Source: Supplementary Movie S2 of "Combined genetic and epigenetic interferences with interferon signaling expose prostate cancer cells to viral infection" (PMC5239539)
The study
The authors use LNCaP human prostate cancer cells to ask how interferon signalling and epigenetic regulation relate to viral infection. They treat cultures with interferon-alpha (IFNα), with drugs that inhibit DNA methylation or histone deacetylation, or with both, and then infect them.

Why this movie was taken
It is one of a set filmed under identical settings, one per treatment. In S2, cells received IFNα (200 U/ml) from 4 h before infection and throughout filming. The virus is human metapneumovirus engineered to express GFP (0.5 infectious units per cell), described as non-lytic under these conditions. Green is GFP made in infected cells, laid over a grey transmitted-light image (phase contrast). Single panel, 10x objective, stated interval 10 min. The printed clock runs from 00:00:00 to 24:40:00 (h:min:s). Scale bar 100 µm.

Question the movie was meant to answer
Does GFP signal appear in the culture after infection under this treatment, and if so when, in how many cells, and how does it change over time?

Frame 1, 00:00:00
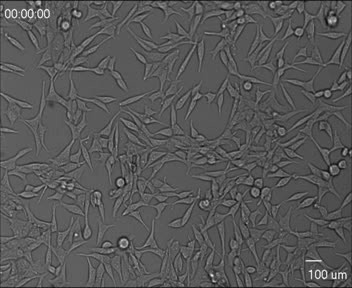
These are LNCaP prostate cancer cells, probably treated with IFNα and exposed to GFP-expressing human metapneumovirus. The virus fuses with a host cell, and its own polymerase then transcribes the negative-strand RNA genome in the cytoplasm. GFP therefore reports viral gene expression, not mere attachment or entry. If infectious units land at random, a dose of 0.5 per cell would reach about 40% of cells in the first round.

In responsive cells, IFNα binds its receptor and activates JAK1 and TYK2. These phosphorylate STAT1 and STAT2, which join IRF9 to switch on antiviral genes that can block viral transcription and translation. A 4 h head start should let that state build before the virus arrives. In other work, however, both JAK1 copies carry inactivating mutations in LNCaP cells and the gene is also epigenetically silenced; the same IFNα dose did not raise phosphorylated STAT1 in them [PMC5797546]. The movie therefore tests whether the added cytokine can protect them at all.

For now the culture looks healthy and shows no detectable GFP, so any virus inside has not yet made enough reporter to see. Most cells are attached, spindle-shaped or polygonal, and linked into a subconfluent network around open gaps. The scattered round, refractile cells are probably a mix of dividing and loosely attached or dying cells; one frame cannot separate these.

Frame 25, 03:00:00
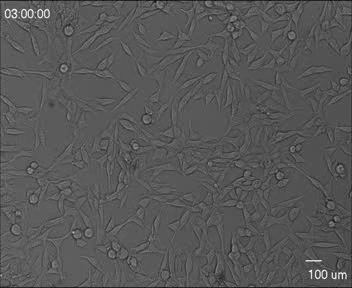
The culture is proliferating while any infection remains silent. Several of the round cells were in mitosis, which partly settles the earlier ambiguity. Two that were already round at the start had each become a pair of smaller cells by 00:20 and 00:50, and the second pair then flattened back among its neighbours. Another cell rounded up by about 01:50 and was a pair by 03:00. Rounding reflects loosened adhesions and a stiffened actin cortex, which make room for the spindle. One tapered cell rounded by 00:20 and still looks undivided at 03:00, so it may be delayed in mitosis or detaching.

IFNα can slow proliferation in responsive cells, but it has not stopped division here; without an untreated comparison, a partial effect cannot be excluded. No GFP is detectable. That does not yet indicate protection, because viral transcription, translation and GFP maturation probably need longer than this. The network keeps rearranging, without widespread cell loss.

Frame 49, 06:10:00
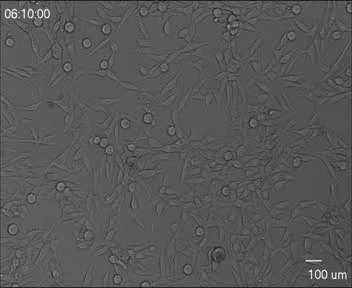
The culture is still dividing with no detectable GFP, but a second population of round cells is building up that does not behave like ordinary mitosis. One cell below the central network shows the normal tempo: it had rounded by 04:30, was a pair of daughters by 05:00, and both had largely flattened by 06:10 as they rebuilt their adhesions. Isolated round cells have meanwhile risen from about 10 at 03:00 to about 25. In the upper left, one has stayed single and round since the first frame, a second since about 01:00 and a third since 03:30; another, left of the large central gap, rounded at 02:30 and is still undivided. These are probably stalled before anaphase or have lost their grip on the substrate; LNCaP cells are known to adhere weakly. Stress from interferon, virus or imaging could contribute, but the rise precedes any detectable viral expression, and nothing here separates these causes.

A dark clump near the lower edge has resolved into one unusually large, thick-rimmed round body, perhaps a swollen dying cell or a cell aggregate. Most cells remain attached. Silence at about 6 h still cannot distinguish protection from slow viral expression.

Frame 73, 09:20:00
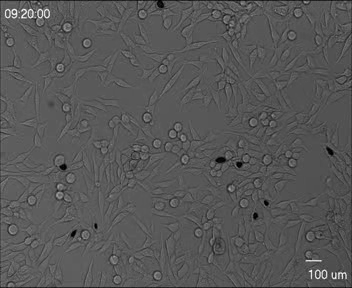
Viral gene expression has probably become detectable, despite the presumed IFNα treatment. About nine scattered cells now carry dense, sharply bounded signal that fills spindle or angular outlines. I read this as the GFP overlay rendered dark, since dying cells would more likely shrink or bleb, but this reading is provisional. The first appeared at the top edge by 07:40, a second in the crowded central-right area by 08:50, and most of the rest as small specks at 09:00 that had filled out by 09:20. Specks that grow inside a cell of fixed outline suggest its thickest part crosses the detection threshold first. The scatter suggests independent first-round infections reaching threshold at different times, rather than spread between neighbours. They are only a small fraction of the culture, far below 40%, but late expression or partial protection could both explain that.

Division continues: one round cell above the centre had become a pair by 07:10. In the upper left, the cell that rounded at 03:30 finally split at 08:10, with a bright fragment beside it, and flattened by about 09:00. A mitosis lasting over 4 h means at least one long-rounded cell was delayed rather than lost. Several others there and in the lower left remain single and round. The large body near the lower edge lost its thick rim and looks flatter, so a simple dying cell is now less likely.

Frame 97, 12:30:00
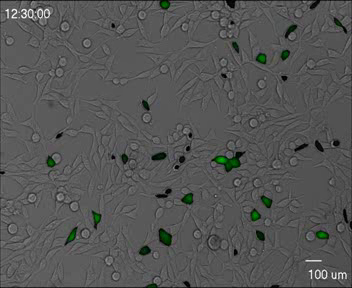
Viral gene expression is now accelerating, so the presumed IFNα has not blocked it across the culture. The earlier provisional reading holds: dark cells go on to show clear GFP, so the dark fill marks reporter near the overlay's threshold, not death. Positive cells have risen from about nine to more than 40, still a small minority. GFP was clear in several by 11:00, and the early central pair is now among the brightest. The stable reporter probably accumulates while the viral polymerase copies new templates for transcription.

Rates differ between cells: one at the right, already detectable at 09:20, remains dim, while a lower-central cell detected only by 10:20 has overtaken it. Different genome doses or antiviral states could explain this.

New positives are mostly scattered, favouring asynchronous first-round infection. However, neighbours joined the central pair and a short row of small cells lit up nearby, so local spread or infected siblings are possible. Bright cells remain attached and spread, without visible lysis.

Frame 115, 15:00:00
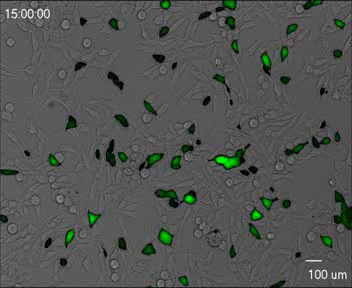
Viral gene expression is still spreading through the culture, and the presumed IFNα treatment is not stopping it even where infection had begun. Detectable cells have nearly doubled to roughly 80, and the upper left, almost silent at 12:30, now holds many. Cells that were at threshold have mostly brightened rather than stalled or faded, consistent with a viral polymerase that keeps transcribing. Most cells remain negative.

Many new positives stand alone, which still fits late first-round infection. Others appear directly against bright cells: below one at the upper right, beside the central group and beside a lower-central cell by 14:30. Daughters of a recent division should inherit similar GFP, so these dim-beside-bright contacts make local spread more plausible. In other cell types, this virus can pass through cell contacts or fuse neighbours; the central group and a patch at the right edge look merged, but overlapping cells could look the same. Positive cells persist without visible lysis.

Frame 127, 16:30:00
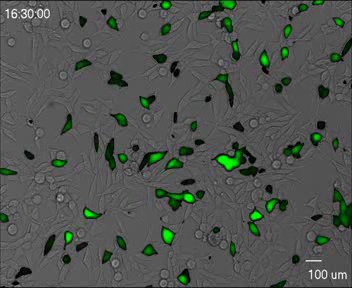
Viral gene expression is still deepening in infected cells while recruiting new ones, now roughly 90 by eye, so the presumed IFNα has not contained it. Most cells near threshold at 15:00 have brightened, including the upper-left cluster. One small cell above the central group instead stayed dim and shrank, perhaps because it is rounding or its infection is restrained.

An infected cell also appears to divide. At the lower right, a dim GFP-positive cell that was round at 15:00 is still single at 15:40, but by 15:50 it is two equal lobes of the same brightness. They then spread against a bright neighbour. Equal GFP on both sides is what splitting one cytoplasm predicts, so viral expression probably leaves the division machinery working, and some positives may arise without new infection.

Other new positives come in two patterns. Isolated cells, such as a spindle cell below the centre that appeared by 15:40, fit late first-round infection. Several others gathered at the far edge of the bright central group by 15:40, adding to the case for local spread.

In the lower-central row, signal became continuous with the bright cell by about 16:20. This could be contact, overlap or fusion; the persistent brightness gradient argues against complete mixing of cytoplasm. Bright cells show no clear lysis, while most of the culture remains negative.

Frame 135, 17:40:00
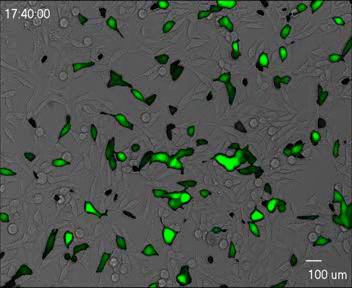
Viral gene expression is still increasing, and the count of GFP-positive cells has risen modestly to roughly 105 to 115 by eye. Most cells near threshold at 16:30 are now clearly positive, so they are not being held at an early stage by the presumed IFNα. Several new positives stand alone in the left half. One beside a bright lower-left cell begins as a dot at 16:40 and fills a spindle by 17:40; its thick centre probably crossed the detection threshold first, rather than the cell growing.

Infection apparently does not prevent division: a round, dim cell at the lower left, single through 17:20, became two similarly dim bodies by 17:40, though a neighbour crossing threshold could look alike. Division could therefore add positive cells without new infection.

Left of the brightest central group, two bright cells became continuous by 17:20, and a dimmer neighbour joined by 17:40. Their unequal brightness still favours contact or overlap, but recent fusion remains possible. No clear lysis is visible.

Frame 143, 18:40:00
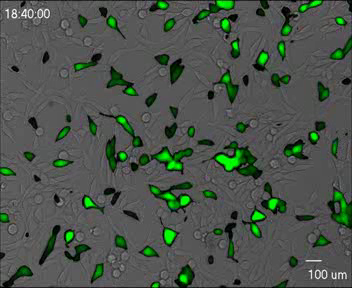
Viral gene expression continues to recruit cells, now roughly 115 to 125 by eye, but several apparent mergers are coming apart, which weakens the case for widespread fusion. Left of the brightest central group, the dim cell that had joined its bright neighbours narrowed and rounded by 18:40, leaving at most a thin contact and staying dim. In the upper-left chain, a bright cell pulled away from one dimmer partner toward another, again with no sign of GFP sharing. The lower-central row also resolves into cells with visible boundaries, so most of these were probably contacts between motile cells.

New positives lie beside infected cells at the upper right and above a lower-central spindle, as local spread predicts, while an isolated upper-left cell fits late first-round infection. Several threshold cells have brightened, so the presumed IFNα is still not containing expression. The probable lower-left daughters have flattened into a crescent, supporting division during infection. Lysis is still not evident.

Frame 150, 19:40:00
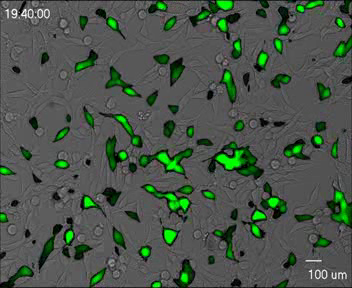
Viral gene expression keeps recruiting cells, now roughly 125 to 140 by eye, and cells near threshold keep brightening. Spread around infected cells gains support: at the near edge of the brightest central group, a new positive begins as a dot at 19:00, fills an elongated body by 19:20 and is faintly green by 19:40. A late first-round infection could still coincide there.

The dim cell that had pulled away left of the other bright central group touches it again by 19:20 yet stays dimmer, which suits reversible contact better than fusion. Lower down, a threshold cell brightened and became continuous with a spindle and a small neighbour, where fusion remains possible.

One bright lower-central cell rounded by 19:00 and stayed single and round, so it may be entering mitosis or losing adhesion. In contrast, a GFP-negative cell that had been single and round since 02:30 broke abruptly into a granular cluster between 19:10 and 19:20, resembling apoptotic blebbing. After nearly 17 h round without dividing, it probably died from prolonged mitotic arrest or lost adhesion. With no detectable reporter, nothing ties that death to the virus; bright cells still show no clear lysis.

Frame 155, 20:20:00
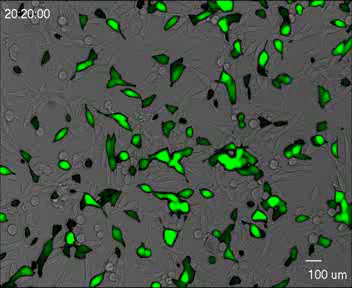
Infected cells appear to be dividing while viral gene expression continues, which helps settle the rounding seen at 19:00. The bright lower-central cell had put out a small bulge by 20:00 and is two touching, similarly bright lobes by 20:20. A round positive cell above the largest central group also became a waisted pair between 20:00 and 20:20. Equal GFP on both sides is what splitting one cytoplasm predicts, so mitosis is likelier than detachment, although blebbing of the first cell remains possible. Some positive cells therefore probably arise without new infection.

Recruitment also continues: new threshold cells sit near a positive cell above the central groups and beside a lower-right one. A left-hand cell visible as a speck at 19:40 filled out by 20:20, probably as its reporter accumulated.

The upper-left chain and the curved central cell each separated from a partner, again fitting reversible contacts. The GFP-negative granular cluster is dispersing, while bright cells show no clear lysis.

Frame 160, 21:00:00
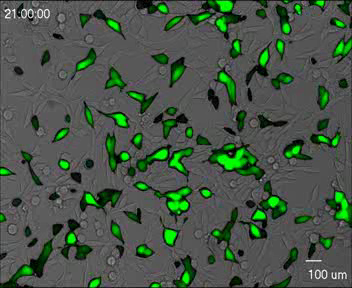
The infected cells that appeared to divide are now spreading again, so viral gene expression evidently leaves the division machinery working. The two-lobed lower-central cell has flattened into an angular body with two bright centres. The pair above the largest central group keeps its waist while each half lengthens and tapers, as re-adhering daughters do. Re-adhesion fits the end of mitosis and makes blebbing of the first cell unlikely, although neither pair has clearly separated.

Infection continues to recruit cells slowly. Above the largest group, a speck at 20:40 fills a spindle by 21:00, and another threshold cell appears against a positive cell left of the lower-central trio, as local spread or late expression could produce. A round left-hand cell passes from threshold to faint GFP, so rounding does not stop reporter accumulation.

In the other central group, the left bright cell and its curved neighbour separate by 21:00, arguing against their fusion, while two positive cells at the right come into contact. Bright cells still show no clear lysis.

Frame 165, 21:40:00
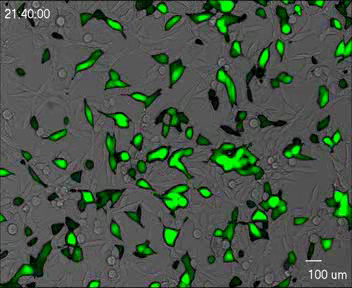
Infected cells keep accumulating reporter while recruitment stays slow. Several left-hand cells pass from threshold to faint GFP, and an isolated threshold cell appears at upper centre by 21:40, so the presumed IFNα is still not holding expression down.

The strongest candidate for fusion yet lies above the central groups. Two threshold cells closed around two GFP-positive neighbours by 21:20, and by 21:40 the four form a nearly continuous ring with GFP reaching into the formerly dark members. Fusion through the viral fusion protein could share cytoplasm this quickly, but the uneven brightness also allows overlap plus their own expression. Elsewhere contacts again reverse: the dim cell left of the curved central one stretches toward its bright neighbour at 21:10, then rounds away by 21:20, and a dim cell at the right ends up detached from a bright partner.

The probable dividing lower-central cell spreads further. One threshold cell at the upper right turns knobbly by 21:40, possibly early blebbing, but bright cells show no clear lysis.

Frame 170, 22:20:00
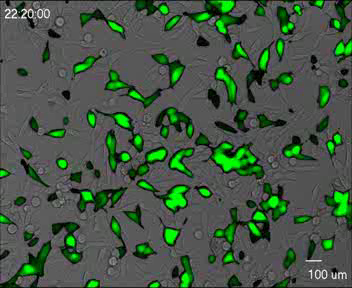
Infected cells continue to divide while viral gene expression slowly adds new ones. A round, faintly GFP-positive cell at the left stayed single through 22:00 and is two small, similarly dim cells by 22:20, the clearest division yet because the halves are already apart. A bright round cell at the upper right also becomes two equally bright lobes, probably another mitosis. One left-hand spindle has shortened to an oval, which could be early rounding.

A new positive at the upper left grows from a faint speck at 21:40 to a full cell body by 22:20. No infected cell body touches it, but a bright neighbour's thin process points at it, and a fine line visible without GFP seems to bridge the gap. In bronchial cells this virus can spread through intercellular extensions [PMC5040343], so contact transfer is possible, although a late first-round infection fits equally well.

The ring proposed as the best fusion candidate has opened: its lower cell separated by 21:50. That cell at least was probably only touching, though the remaining arch is still continuous and could be fused. A left-of-centre group likewise splits while other bright cells make new contacts. The knobbly threshold cell has not fragmented, weakening blebbing, and bright cells show no clear lysis.

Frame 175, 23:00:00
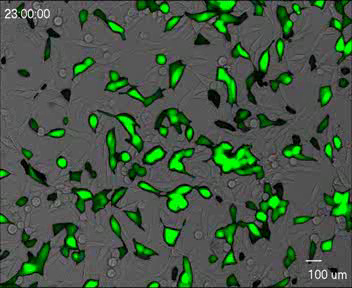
Infected cells keep dividing and rounding, while viral gene expression still recruits a few more. The probable mitosis at the upper right gains support: its two bright lobes stay distinct through 23:00 while a thin, dim margin spreads out from the lower one, as daughters do when they re-adhere. Above centre, a tapered GFP-positive cell is still spread at 22:40 but is round and brighter by 23:00. Losing its adhesions makes it thicker, which concentrates GFP along the light path, so the brightening need not mean faster viral transcription. It may be entering mitosis or detaching. A dimmer cell left of centre rounds by 22:30 to 22:40 and seems lobed by 23:00, perhaps dividing, although a dim neighbour pressed against it confuses the outline.

Threshold specks at the left edge and right of centre have filled out, consistent with reporter accumulation.

Contacts remain fluid: two bright left-of-centre cells become continuous by 22:40, possibly through fusion, while an upper-left pair separates. Bright cells still show no clear lysis.

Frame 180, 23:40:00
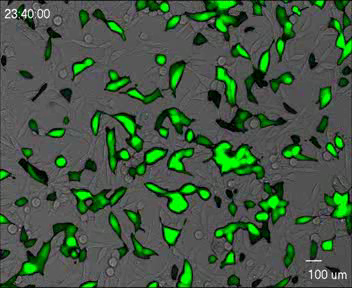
Infected cells are still accumulating reporter, and the culture gains a few more positives late in the recording. Beside the lower central chain, a speck at 23:20 becomes two small threshold bodies by 23:40, close to cells already expressing virus. Another threshold cell appears beside the bright group at the top edge. Both fit local spread, though late first-round expression is not excluded. At the upper left, two separate specks join into one spindle by 23:20, so they were probably parts of a single cell whose thinner middle reached the detection threshold later.

The dim lobed cell left of centre has drawn its extra lobe back in: from 23:10 it is a single oval beside a clearly dimmer neighbour. That favours a passing surface bulge over division. The round cell above centre remains single, so mitosis and detachment are both still possible.

Contacts again behave as reversible. A spindle pulls free of a lower group right of centre by 23:20, arguing against its fusion there, while a dark cell joins a GFP-positive neighbour without brightening to match. Bright cells show no clear lysis.

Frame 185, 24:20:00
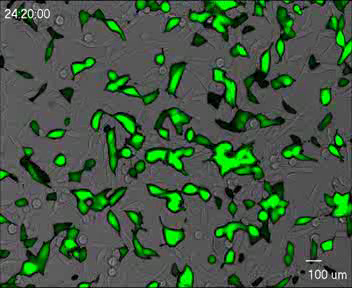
Infected cells keep loading with reporter, and recruitment continues at a trickle. Several left-hand cells near threshold grow brighter, including a long spindle whose GFP now runs along most of its body. A dark, compact threshold cell appears near the lower-left edge, and another dark body caps a GFP-positive spindle left of the central cells. The second could be local spread, or the spindle's own thin tip.

Contacts still turn over within tens of minutes. Two bright central cells, apart at 23:40, extend toward each other by 24:00 and abut by 24:20, but a dark seam remains between them, which favours touching over fusion. The lower-central chain breaks into two parts by 24:00, so its members were not all fused.

The largest cell of that chain is suddenly smaller and notched at 24:20, perhaps contracting or beginning to bleb, though it keeps its GFP. The round cell above centre now bears a thin process and shows no daughters, making mitosis less likely. Clear lysis remains absent.

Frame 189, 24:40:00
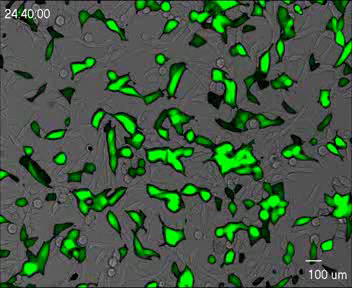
Infected cells keep their reporter and keep changing shape as the recording ends, with one possible further division. Left of centre, the brighter of two touching dim cells elongates at 24:30 and shows two similarly bright lobes at 24:40. Mitosis would produce that, but the same cell bore a brief lobe at 23:00 that it drew back, so a single time point cannot exclude another passing bulge.

The notched cell in the lower-central chain has smoothed out and at most touches its right-hand partner again, so contraction fits better than blebbing. The two bright central cells press closer but keep a boundary. The round cell above centre is still single and keeps extending short processes, now on a different side, which suits a partly detached cell probing its surroundings better than mitosis. At the right, a threshold cell becomes small, round and faintly green, perhaps because rounding concentrates its reporter.

Viral expression, first detected near 07:40, has thus continued despite the presumed IFNα, without clear lysis. Many cells remain negative. A companion field that file order places as untreated shows fewer positives at the end, about 40 to 50 against nearly 150 or more here, so the comparison gives no sign of protection; single fields cannot exclude a partial effect.

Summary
LNCaP cells supported growing viral gene expression despite presumed IFNα treatment. After entry, metapneumovirus polymerase transcribes the RNA genome in the cytoplasm, so GFP reports viral expression rather than attachment. IFNα should oppose this through JAK-STAT signalling, but in other work LNCaP cells lack working JAK1, through mutation of both copies and epigenetic silencing, and do not phosphorylate STAT1 in response to it [PMC5797546].

The cells divided without detectable reporter until about 07:40, when the first crossed the overlay's threshold as a dark body. GFP was clear in several by 11:00. Positive cells rose from about nine at 09:20 to over 40 at 12:30, roughly 80 at 15:00, 125 to 140 at 19:40 and about 150 or more at 24:40. Late recruitment was slower, yet the GFP-covered area doubled from about 10% to 19% of the field between 19:40 and 24:40, so most of the late rise was probably brightening and spreading of cells already infected. Scattered positives fit asynchronous first-round infection; later neighbours suggest some local spread. Some infected cells probably divided, and contacts repeatedly formed and broke. Bright cells showed no clear lysis, and many cells stayed negative.

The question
The movie clearly answers whether and when GFP appears: none is visible at 00:00 or 06:10, it becomes detectable near 07:40, and it is unmistakable by 12:30. Its change over time is also clear, since GFP-positive area and brightness rise through 24:40, although the brightest cells reach the display limit. The number is only partly answered: about 150 or more at the end, probably still a minority, but touching cells and divisions blur counts. Whether IFNα reduced infection needs other movies. The file order of all eight supports this being S2. In the movie placed as S1, without IFNα, GFP appears by about 08:20 and 40 to 50 cells are positive at the end, so IFNα shows no sign of lowering the number infected. Those S1 cells look brighter at matched times, which could mean slower expression here or a differently scaled overlay. With one field per treatment, a partial effect remains open.

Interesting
1. Infected cells probably divide. Equally bright halves appeared at 15:50, 20:20 and 22:20, and several pairs re-spread afterwards. Division could expand the infected population without new virus. Confidence is high; a nuclear marker and lineage tracking would test it.

2. Positive groups grow around early bright cells, especially the central-right group from 12:30 to 24:40. This could reflect contact spread, infected siblings or fusion. In bronchial cells this virus spreads partly through intercellular extensions that neutralising antibody does not fully block [PMC5040343]. Local spread is moderately likely; fusion is uncertain, because several apparent mergers came apart. Neutralising antibody could test extracellular spread, a fusion inhibitor could test fusion-dependent spread, and co-cultured cells carrying different cytoplasmic labels could reveal fusion.

3. Isolated GFP-negative round cells rise from about 10 to about 25 by 06:10, before any GFP is detectable, and stay near that level to 12:30. Their fates differ: one divided after more than 4 h, one fragmented at 19:20 after nearly 17 h, and two in the upper left were still single and round at 24:40. This suggests a mixture of slow mitosis, arrest ending in death, and lost adhesion, perhaps from treatment, infection or handling. Confidence in the rise and these fates is high; the later fall is less certain because GFP covers some cells. A DNA marker, phospho-histone H3 staining and mock-infected controls would separate the causes.

